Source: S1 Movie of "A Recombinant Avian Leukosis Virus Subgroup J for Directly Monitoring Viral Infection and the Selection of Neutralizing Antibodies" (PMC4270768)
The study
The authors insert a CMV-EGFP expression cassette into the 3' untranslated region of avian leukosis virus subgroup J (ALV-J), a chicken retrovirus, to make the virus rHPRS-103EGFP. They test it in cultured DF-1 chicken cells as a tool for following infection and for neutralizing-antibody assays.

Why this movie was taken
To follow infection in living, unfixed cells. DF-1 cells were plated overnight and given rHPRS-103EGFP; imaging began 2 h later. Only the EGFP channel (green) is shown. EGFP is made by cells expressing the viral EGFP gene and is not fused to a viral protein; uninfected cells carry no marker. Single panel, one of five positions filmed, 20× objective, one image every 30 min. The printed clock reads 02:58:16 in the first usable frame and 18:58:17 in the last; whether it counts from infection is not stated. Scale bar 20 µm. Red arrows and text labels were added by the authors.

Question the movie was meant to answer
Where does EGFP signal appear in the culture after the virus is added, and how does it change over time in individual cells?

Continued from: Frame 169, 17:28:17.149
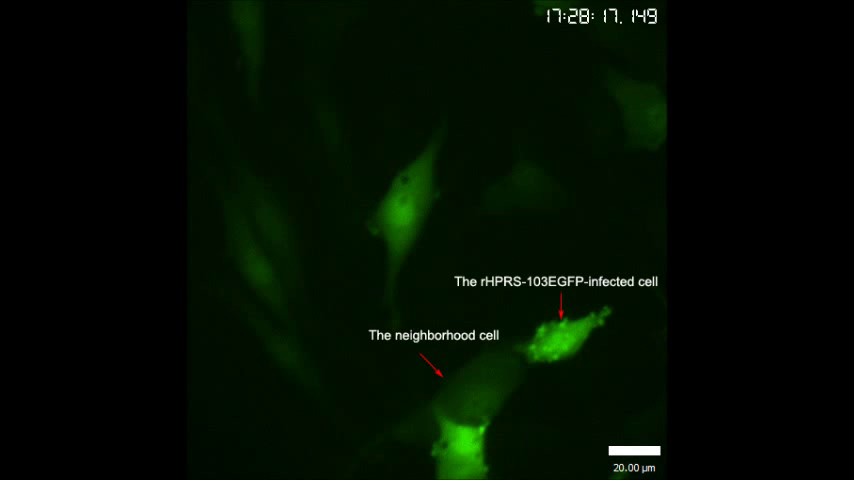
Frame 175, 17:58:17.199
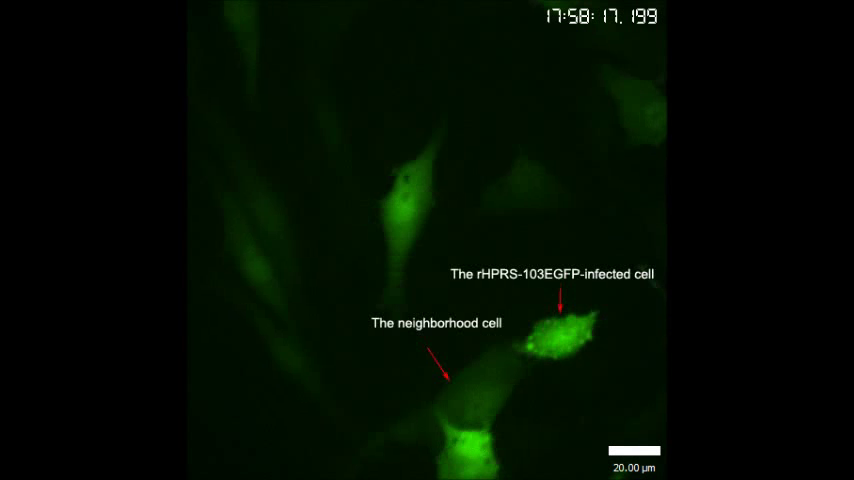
The arrowed cell abandons its second outward process as it did the first, pulling the beaded arm back to a short point within 30 min and becoming compact again. The large knobs at the arm's tip and along the upper margin are mostly gone, leaving finer bumps. This fits blebs being reabsorbed while myosin tension stays high, with adhesions at the far end probably too weak to hold a front. The small point facing the neighborhood cell persists, so that end may be better anchored.

The triangular cell continues to brighten, by about a fifth in total signal, while the spindle cell barely changes, so EGFP accumulation remains the best explanation there. The neighborhood cell gains only a few per cent at most, too little to separate from measurement noise over this one interval. The lower bright cell withdraws a few micrometres from it and loses most of its shoulder knobs, but one corner stays drawn out as a horn, probably held by a remaining adhesion.

The spindle cell takes back its rounded side knob, supporting a transient bleb, and its thin tail becomes a broader, blunter process.

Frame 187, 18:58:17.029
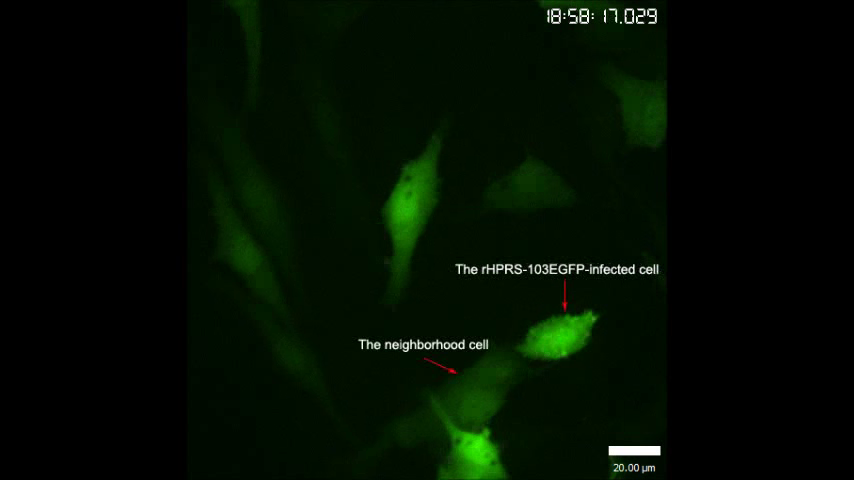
The triangular and neighborhood cells both brighten strongly in this last hour. Total signal nearly doubles in the triangular cell, and peak signal rises by about 40% in the neighborhood cell, against roughly 15–30% in established positive cells. Sharper focus or exposure probably supplies part of the rise, but not all, so continued EGFP synthesis is likely in both. The triangular cell now shows a crisp outline and dark, EGFP-excluding spots like those of the brighter cells.

The lower bright cell turns its anchored horn into a real process: by 18:28 the horn roughly doubles in length along the neighborhood cell's flank, and it persists at 18:58. Protrusion, or the body pulling back from a fixed tip, could produce this. The cell's concave end meanwhile fills into a small, knobbed peak.

The arrowed cell stays compact but changes its surface: knobs crowd its upper margin at 18:28, then largely smooth out by 18:58, leaving a beaded far tip. The spindle cell pushes out a round side bud and loses it within 30 min, again fitting a transient bleb. Over the whole movie, infected cells stay motile and bright without clear virus-induced death; a weakly positive cell beside a bright one is shown, but virus passing between them is not.

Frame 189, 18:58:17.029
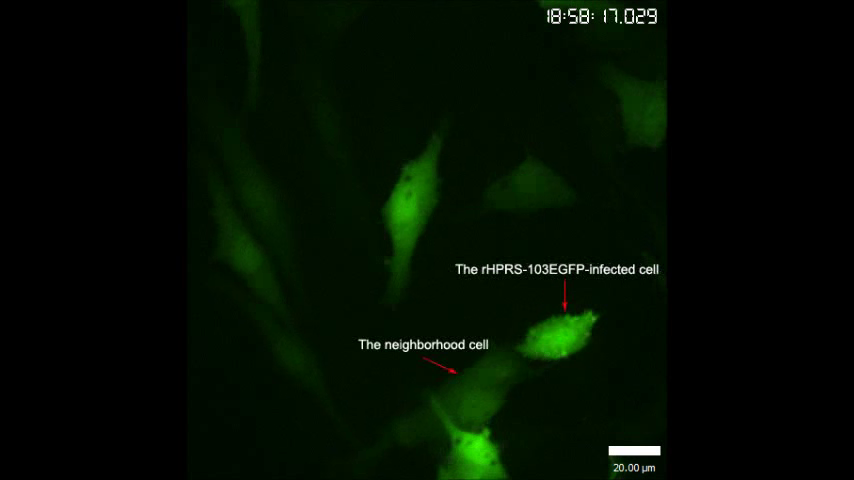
The cells do nothing new here: the clock still reads 18:58:17.029, so this is the same final time point held on screen, and no biological time has passed. The arrowed cell keeps its compact, finely bumped body and beaded tip, the lower bright cell its horn, and the neighborhood cell its dim, even EGFP. Slight differences in texture come from video compression and say nothing about blebbing or viral expression.

The movie therefore ends with infected DF-1 cells intact and holding very different amounts of EGFP, probably reflecting differences in when expression began, proviral number or integration site, and cell thickness. The neighborhood and triangular cells are still dimmer than the established cells but were rising when filming stopped, as recently infected cells should. Whether they would have caught up or levelled off cannot be judged from a repeated image; later time points would be needed.

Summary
RHPRS-103EGFP turns infected DF-1 fibroblasts into EGFP producers. From other work, ALV-J enters through chNHE1, is reverse-transcribed and integrates; the inserted CMV promoter then drives free EGFP, which fills the cell. Several cells were already positive at 02:58, so switch-on in the brightest cells was missed. Their EGFP kept accumulating: the spindle cell's total signal rose by about a third from 03:58 to 05:58 and more than threefold by 18:58, despite shared dips near 09:58 and 13:28 that probably reflect focus or illumination. Expression did not stop motility: the pair separated between 06:58 and 08:28, and cells repeatedly extended and withdrew processes. One faint cell probably divided between 05:58 and 06:58, and two faint bodies that drew apart from 02:58 may be daughters of an earlier division. From about 12:58 the arrowed cell became compact and knobbly, with probable blebs, yet it extended processes at 15:28 and 17:28 and stayed intact. Meanwhile new dim cells emerged: one beside the spindle cell and the future neighborhood cell from about 08:28–10:28, and a triangular cell from about 15:28. All brightened afterwards.

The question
Largely yes. EGFP is present at 02:58 in the arrowed cell, its first neighbour and the spindle cell, and strengthens there over hours (compare 03:58, 05:58 and 18:58). It then appears in other cells. The triangular cell is the clearest: undetectable or nearly so until 14:28, faint at 15:28, then about sixfold brighter in total from 15:58 to 18:58, while the spindle cell rose only about 1.2-fold. The neighborhood cell is a very faint band by 10:28 and rises about fourfold in peak signal from 11:58 to 18:58, against about 1.7-fold in the spindle cell's total. The dim cell beside the spindle cell emerges between 08:28 and 11:58. Focus or exposure contributes to shared changes but should not produce these unequal rises; movement into place remains possible for the earliest faint signals. Other positive cells enter from outside the view. The movie does not show virus passing between cells, and without an uninfected-cell marker or virion label it cannot time infection or tell inoculum from cell-derived virus.

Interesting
1. New expression does not need visible contact with a bright cell: the triangular cell rises alone in open space, while the neighborhood cell rises between two bright ones. Both may be late-expressing cells infected by the original inoculum, or cells infected by free virus from others; thin or unlabelled contacts cannot be excluded. High confidence in the triangular cell's rise, low in its source. Test by adding a neutralizing or entry-blocking antibody after the first round and comparing how many cells still switch on.

2. The arrowed cell and the lower bright cell become compact and knobbly late on, while dim cells stay flat. Infection, light damage or cortical tension could cause this, and thickness adds to how bright those cells look. Low confidence. Test with uninfected and EGFP-only controls, a volume dye and myosin inhibition.

3. A positive cell probably divides by 06:58, and perhaps another just before 02:58, so provirus inheritance could enlarge the EGFP-positive population without new entry. Moderate confidence for the first, since the furrow was missed, and low for the second. Test with labelled chromatin, faster imaging and lineage tracking, with and without neutralizing antibody.

